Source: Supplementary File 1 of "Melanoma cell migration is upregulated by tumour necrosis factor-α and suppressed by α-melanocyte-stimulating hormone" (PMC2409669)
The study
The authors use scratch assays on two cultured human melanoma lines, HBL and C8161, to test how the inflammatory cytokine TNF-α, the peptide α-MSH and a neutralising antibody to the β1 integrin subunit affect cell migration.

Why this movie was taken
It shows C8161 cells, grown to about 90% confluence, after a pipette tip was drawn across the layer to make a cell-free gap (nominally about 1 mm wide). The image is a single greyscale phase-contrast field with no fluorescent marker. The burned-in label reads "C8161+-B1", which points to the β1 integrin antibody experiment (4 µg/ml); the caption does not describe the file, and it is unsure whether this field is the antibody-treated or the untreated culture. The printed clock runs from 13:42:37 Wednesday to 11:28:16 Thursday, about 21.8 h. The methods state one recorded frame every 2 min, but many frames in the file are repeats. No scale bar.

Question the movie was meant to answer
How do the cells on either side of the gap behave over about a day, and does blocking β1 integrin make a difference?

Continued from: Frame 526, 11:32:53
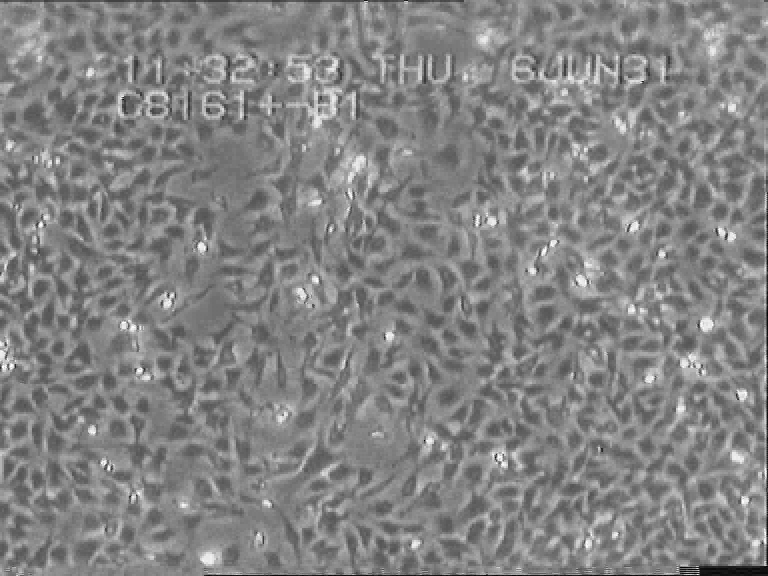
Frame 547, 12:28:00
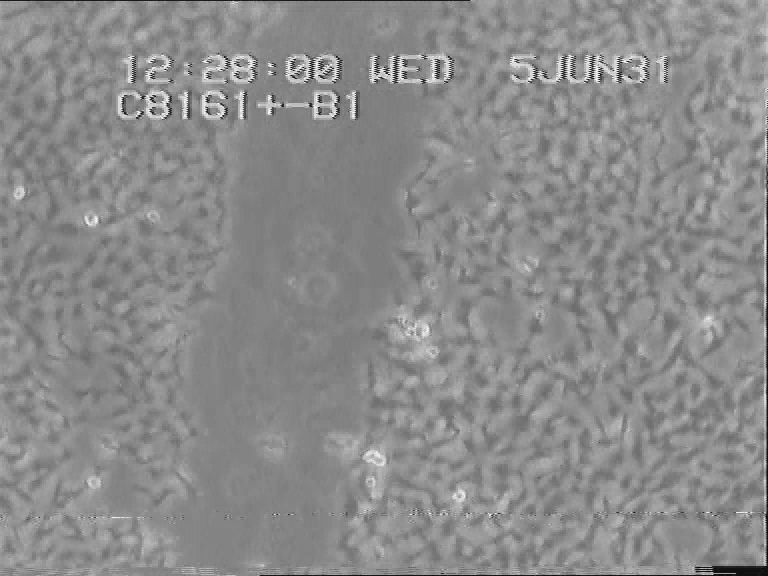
The closed wound has not reopened: the clock jumps back to Wednesday, and these C8161 cells border a fresh scratch, apparently in a separate culture or field. Readings on both films come every five minutes, and these fall a constant 23 s after the first culture's, so the two were probably filmed at two positions in one session. The shared "+-B1" label would then suggest one with and one without antibody, but it does not say which is which.

From 11:42:59 to 12:28:00 the edge cells make almost no net advance. They are probably still re-establishing polarity and adhesions after losing neighbours, and an effect of β1 blockade cannot be separated from that normal lag. The layer may already be remodelling. On the right margin, a long, thin cell or process is lost between about 12:02 and 12:12, while smooth oval areas inside that border become distinct. Contracting cells may be pulling apart there, or very flat cells may fill them; low contrast and a possible focus shift limit this reading. Farther down the margin, a bright cluster gains rounded bodies, probably weakly attached or injured cells. Because the first film starts two clock hours later, time since wounding is uncertain, so closure should be compared by both clock and recorded time.

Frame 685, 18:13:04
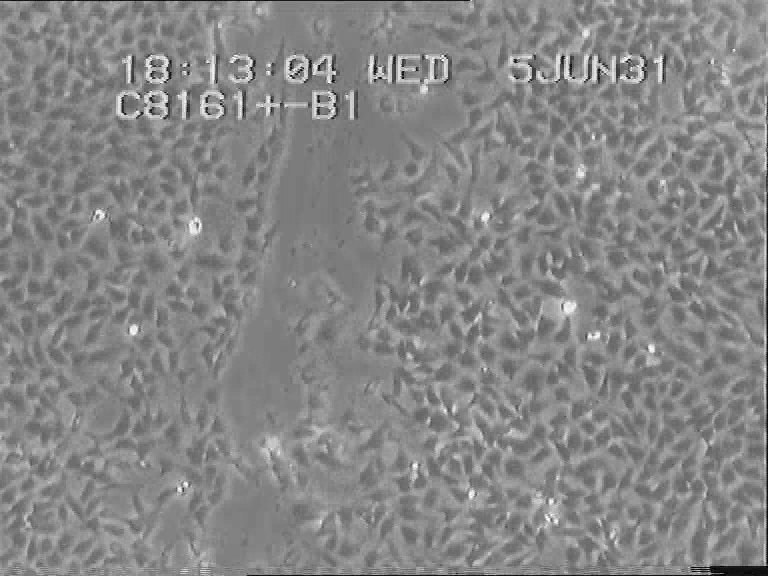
These C8161 cells now close their scratch faster than the first culture. By 18:13, about 6.5 recorded hours in, just over half of the bare area is gone, against roughly a quarter to two-fifths in the first culture after the same time, although the starting gaps differed by only about a tenth. Over the same clock hours the advantage is smaller.

After the initial lag, both borders creep inward. The left edge advances as a nearly continuous line, with elongated cells running along it. On the right, faint, very flat cells or lamellae extend ahead of the denser layer, surround the fixed bright bodies and almost bridge the lower gap by 18:13, leaving a pocket below. Lamellipodia gripping fresh matrix, with crowded neighbours filling in behind, could produce this steadier advance. The first sharp narrowing, around 13:03–13:23, coincides with a focus change, so part of it may be apparent.

The smooth oval areas inside the right border are largely covered by dark cells by about 15:23, so they did not become lasting gaps.

The contrast would fit working β1 here and blockade in the first culture, but this layer looks more continuous and time since wounding is uncertain, so treatment remains unresolved.

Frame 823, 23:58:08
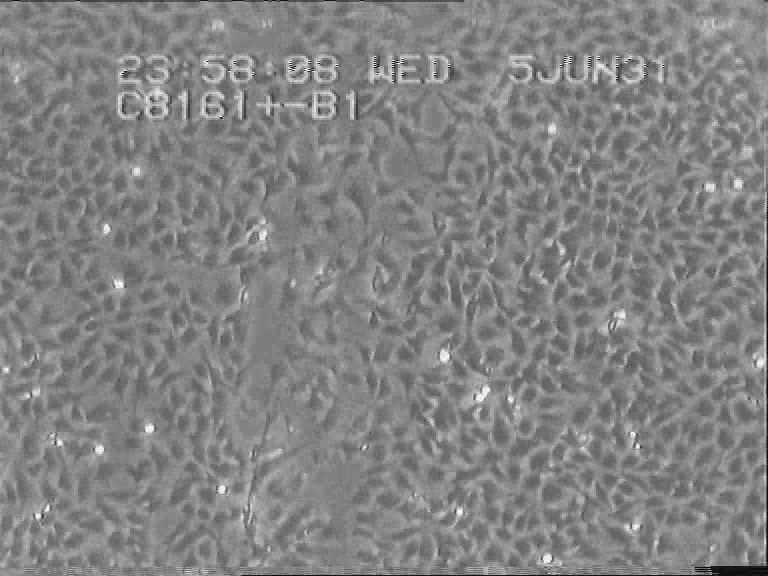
The C8161 cells nearly close this second scratch, mostly by spreading thin from the right. Their faint, flat advance reaches the left border low down by about 19:13, and the pocket below is largely covered by 21:03. The upper gap then fills, mainly between 21:03 and 23:58, leaving a narrow smooth strip beside the middle of the left border. Cells in the former gap look broader and flatter than those behind, which suggests strong matrix grip and lower crowding. Slender cells persist along the lower left border from 22:03 instead of merging smoothly, and a smooth area nearby may be bare or hold a very flat cell.

Bright rounded cells become more numerous. In the right-hand layer, one is round at 22:03, lobed at 23:03 and gone by 23:58, compatible with division; another stays bright and lobed throughout, favouring death.

At about 12.3 recorded hours, the first culture still had a wide middle gap. That strengthens the case for working β1 here, but starting width, density and the unclear label prevent assignment.

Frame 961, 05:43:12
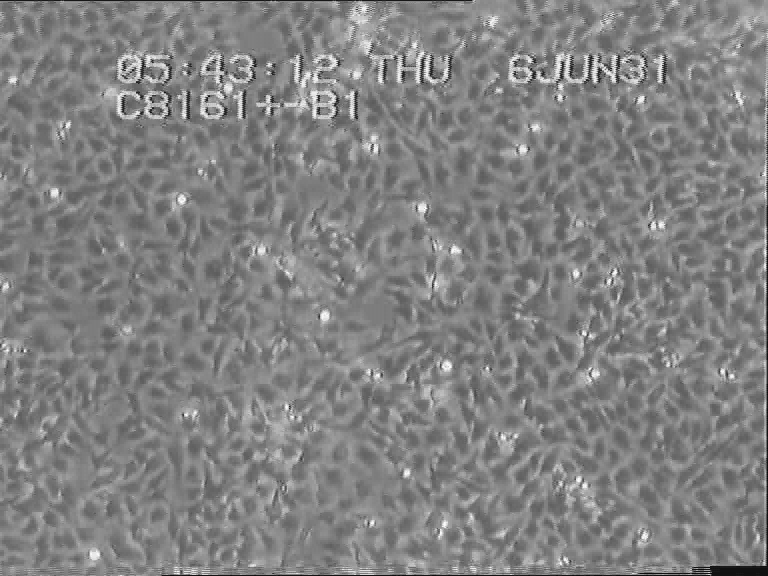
The C8161 cells have effectively closed this second scratch and are now evening out their density across it. The narrow strip beside the left border is covered by 01:53, and the slender cells lower on that border lose their distinct outline over the next hours. Broad, flat cells in the former gap then give way to smaller, crowded ones, probably through inward crawling and some division. The upper smooth area persists until 03:48 and is largely filled by 04:43. Another remains near the middle, but its position changes, so it may be a very flat cell or a shifting space rather than unclosed wound.

Bright rounded cells increase modestly, also along the former gap. Just right of the gap, one cell stays round in the same place from before 23:58 until about 03:13, more than three hours, and lobed bodies then occupy the spot. That is far longer than the rounding of cells here that paired within tens of minutes, and favours mitotic arrest or death over normal mitosis.

At 18 recorded hours the first culture still had a bare pocket, so the difference persists, but treatment remains unresolved.

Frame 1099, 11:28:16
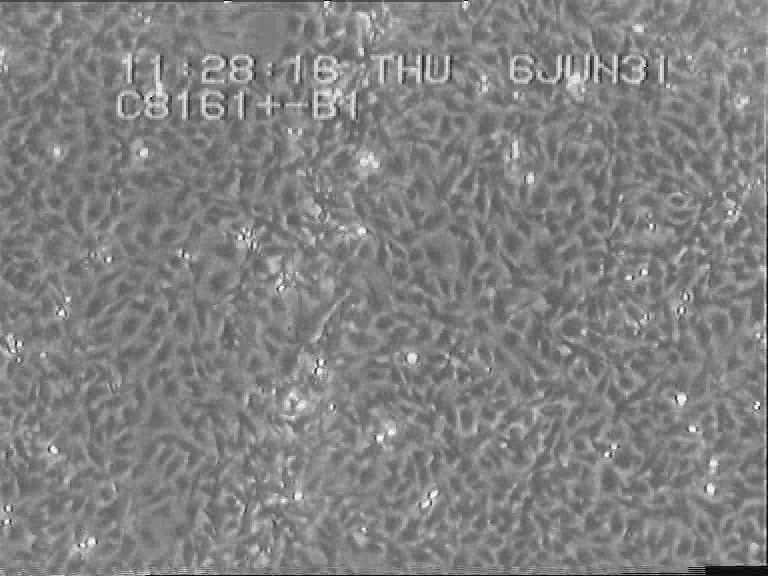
The C8161 cells of this second culture no longer have a wound to close, so they pack more tightly and a seam develops where the gap was. Between 08:33 and 11:28 most cells there become small and crowded. Narrow, phase-bright cells and clusters collect in an uneven line along the former gap, most distinct from 09:33. Cells from the two sides are probably squeezing together or partly overlapping, although trapped dead cells could add brightness. The smooth area near the middle shrinks but one at the upper edge persists, so very flat cells or small bare spots may remain.

Bright rounded cells, most crowded along the gap from 06:43 to 08:33, then thin out there, as expected if many divided and re-spread, though death and detachment would look similar. One just right of the seam appears round from 09:33 to 11:28, suggesting delayed mitosis or arrest.

Both cultures largely close within a day, this one several hours sooner. Working β1 here and blockade in the first would fit, but starting width, density and the ambiguous label leave that unproven.

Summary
C8161 cells crawl by protruding, gripping matrix through integrins, contracting and releasing their rear, and reversible cell–cell contacts let many travel alone. The movie apparently joins two cultures, probably filmed in one session. In the first (13:42 Wednesday to 11:32 Thursday), single cells left ragged borders, often moved along the gap, switched between spindle and compact forms, and made and broke bridges. The middle was still wide at 22:57. Scattered cells then divided the space into pockets (about 02:42–08:42), which filled from several sides. Rounded cells becoming pairs suggest that division contributed. Closure was nearly complete by 11:27.

The second culture (11:42 Wednesday to 11:28 Thursday) barely moved at first, then advanced by broad, flat spreading, especially from the right, with denser cells following. It almost bridged low down by 18:13, was nearly closed by 23:58 and effectively closed by about 04:43. Its cells then crowded along the former gap, with a seam most distinct from 09:33.

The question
The movie answers this partly. Both borders contribute and both cultures largely close within a day: compare 13:42:37, 22:57:44, 07:12:50 and 11:32:53 for the first culture, and 11:28:16 for the second. The bare area halves in roughly 9–12 recorded hours in the first and 5–7 in the second, from starting gaps that differ by only about a tenth; over the first matching clock hours the difference is smaller. Slow, scattered entry in the first would fit β1 blockade, and flat spreading in the second working β1. However, the label does not assign treatment, there is one field of each, and density and time since wounding may differ. In the companion C8161 recording, labelled "-+B1", a narrower gap in a piled-up culture closes in about 4 h, so speed varies between cultures even before treatment is known. The β1 effect is therefore unproven; if either culture was blocked, closure was slowed at most, not prevented. Other integrins could help: C8161.9 cells carry αvβ3 (PMC2683837).

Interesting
1. Compact cells sometimes outpaced spindles, notably by 22:57, and one probably re-spread by 23:37. Reversible switching between weakly and strongly adherent crawling could help melanoma cells cross different matrices. The shape changes are fairly clear; the adhesion link is a guess. Image paxillin and traction forces while inhibiting ROCK or β1.

2. Small, enclosed spaces filled before wider ones in the first culture. Random entry from many sides may suffice without a wound signal. I am moderately sure of the pattern. Make micropatterned gaps of different sizes and shapes, track cells, compare with random-walk simulations, and repeat with division blocked.

3. Some cells apparently divided within tens of minutes, while others stayed round for over an hour, one in the second culture for more than four (22:43 to about 03:13), or became lobed. Weak adhesion, phototoxicity or crowding could delay mitosis or kill cells. Prolonged rounding is fairly certain, its cause is not. Use H2B-GFP with a caspase reporter, with and without antibody, at several light doses.

